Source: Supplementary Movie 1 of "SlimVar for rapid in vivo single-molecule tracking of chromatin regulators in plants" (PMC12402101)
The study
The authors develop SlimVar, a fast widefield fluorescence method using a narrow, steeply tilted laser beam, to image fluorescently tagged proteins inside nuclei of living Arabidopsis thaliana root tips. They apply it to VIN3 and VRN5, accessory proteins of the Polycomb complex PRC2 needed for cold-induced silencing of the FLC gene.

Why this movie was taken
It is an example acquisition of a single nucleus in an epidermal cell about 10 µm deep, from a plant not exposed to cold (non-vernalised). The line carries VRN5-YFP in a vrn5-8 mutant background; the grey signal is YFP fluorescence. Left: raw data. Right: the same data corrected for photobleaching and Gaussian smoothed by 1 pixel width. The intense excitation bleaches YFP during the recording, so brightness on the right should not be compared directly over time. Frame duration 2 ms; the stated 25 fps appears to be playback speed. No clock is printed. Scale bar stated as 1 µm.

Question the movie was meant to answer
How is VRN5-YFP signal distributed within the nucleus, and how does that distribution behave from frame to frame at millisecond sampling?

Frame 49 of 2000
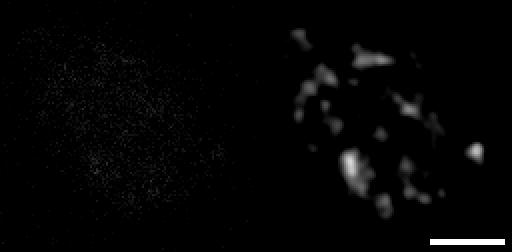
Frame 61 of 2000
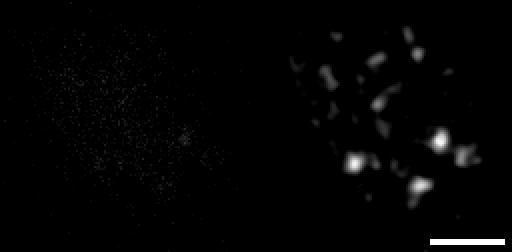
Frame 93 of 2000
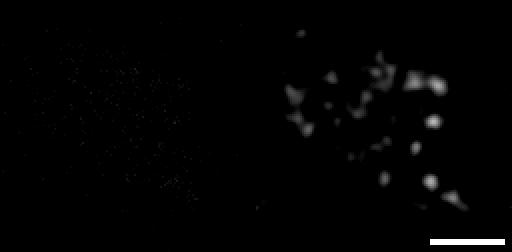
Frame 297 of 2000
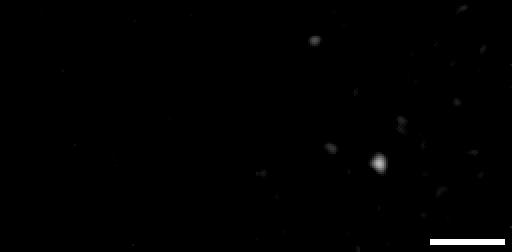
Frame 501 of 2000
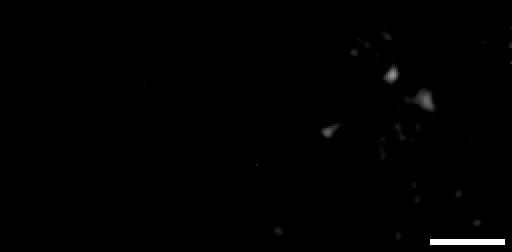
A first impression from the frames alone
A second edge site is occupied alongside the known anchored focus, and the two flicker independently. Seen: a compact focus recurs at frames 321, 350 and 379 within about 0.03 µm by eye, and a focus near the same place is also present at frame 205. At frame 350 both this site and the known anchored site are lit. At frame 379 this one is lit and the other is not. The notes describe only one anchored edge site for this period. Inference: at least two separate VRN5-retaining loci probably coexist, and unmatched flicker suggests local blinking or binding rather than whole-nucleus focus drift. The frame 205 match may be chance.

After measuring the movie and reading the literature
Several stationary VRN5 spots flicker, not just one
In one living root-tip nucleus that was never chilled, a second spot of the gene-silencing protein VRN5 really does stay at one place near the nuclear outline while another fixed spot is also present, but it is one of about a dozen such stationary spots, and whether the two flicker independently, and why they flicker, is not settled.

What could not be shown comes first. With 14 overlapping frames, the two sites' brightness is uncorrelated (rho -0.06), but a true correlation of 0.5 would have been missed more often than not. So independent flicker is compatible with the data, not demonstrated. Chromatin binding and the cause of dark intervals are untested: there is no locus label, photon calibration or unlabelled movie.

What is seen is solid for one nucleus. After bleaching clears the diffuse VRN5-YFP, a spot at the nuclear outline is present in 11 of 17 kept frames from 317 to 381, against about one expected, with matching signal in the raw panel. Frame 205 is part of an earlier six-frame stay 2.5 pixels away. The known anchored site is lit together with it at 329, 345 and 349, and dark at 377 and 381 while the second is lit. The rest of the nucleus does not dim with it, so whole-nucleus focus drift is unlikely.

The spot is not a special partner. Frames 150-600 hold 14 such stationary stays against 3.3 by shuffling, an excess that held in 12 of 12 analysis settings. Ten of the 14 are away from the outline, so there is no edge preference. The post-cold VRN5 movie also shows stays (16 vs 0.27); the VIN3 movie does not exceed chance.

I had thought that return to the same place after darkness might be new. Two candidate returns among 17 stays looked improbable at first (p 0.024), but on re-test with slightly different linking the excess was not significant at any radius (p 0.08-0.23). I keep it only as an unexcluded possibility.

The printed scale is probably wrong by two: noise implies twofold enlargement, the supplement gives 53 nm pixels, and Movie 2 labels an equally long bar 2 um. With doubling, the scatter matches the published 42 nm precision. This is inferred.

The paper already plots slow beside fast VRN5 objects before cold, about 21 tracks per nucleus and many low-diffusivity tracks. Bound Polycomb molecules with second-scale dwell times are known in mouse cells. The observation is right; the biology is an ordinary case of immobile, flickering VRN5.

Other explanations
1. Preferred sites re-occupied by new binding. For: B returns 2.5 px away after about 100 frames; another site (109,164) is seen again 3.3 px away at 1369-1409. Against: the return excess did not survive re-testing with running-mean linking: 1 return within 4 px vs 0.22 (p 0.20), 2 within 6 px vs 0.49 (p 0.08), 2 within 8 px vs 0.85 (p 0.20); the earlier p 0.024 depended on linking details. About 15%. B's gap could equally be dark-state recovery of molecules still anchored (about 45%) or coincidence (about 40%).
2. Chance recurrence of mobile foci as the whole cause: rejected for the set (14 vs 3.3), though about 3 of 14 may arise so. About 5%.
3. Focus drift or global intensity change: disfavoured for 317-381 (rho B -0.04). B had correlated with the nuclear mean at 0.28-0.39 when B itself was included; with A and B masked it is 0.23, p 0.16, over 329-481. About 3%.
4. Hot or telegraph-noise pixels: disfavoured; B's visible width (11 px) equals that of all foci, and 509 of 527 foci (frames 100-600) lie within the outline plus 6 px, which covers 53% of the area. About 2%.
5. Moderate coupling of A and B: not excluded.

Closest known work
Nearest, opened: PMC12402101 (source). Same line and method; many coexisting VRN5 assemblies, slow ones included, before cold. Left over: this pair, stays over 64 frames or more, a same-place return, and a low-power flicker test. 
PMC5056789 (opened, passages): mammalian Cbx7 with a chromatin-bound population and dwell times 0.79 s and 7.3 s; same kind of behaviour, different protein, organism and dye; no paired-site flicker test in passages read. 
PMC7618248 (opened, passages): SlimVar stoichiometry of VIN3 and VRN5 after 6 weeks cold; not persistence of sites before cold. 
PMC7536177 (search abstract only): blinking cycles lasting seconds in PS-CFP2 and mEOS3.2, not YFP. 
PMC5441100 (search abstract only): Polycomb-type chromatin enriched at the Arabidopsis nuclear periphery; no live VRN5.

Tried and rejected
First, tests that failed or could not be run. Return-to-site excess: p 0.08-0.23 at radii 3-12 px on re-test, so the earlier p 0.024 is withdrawn as support. Edge enrichment: none (4 of 14). Independence: underpowered. VIN3 movie: no excess. Binding versus blinking, and chromatin attachment: not testable here (no photon counts, locus label or unlabelled control). 
B vs A over 329-481 (rho -0.40) rejected as evidence because the two stays are offset in time. A long detection run gave no output and was replaced. Single-window scan only put B at the null's extreme. Spot width does not decide the scale question. Frames 350 and 379 were not in the decoded set; 349, 377, 381 used.

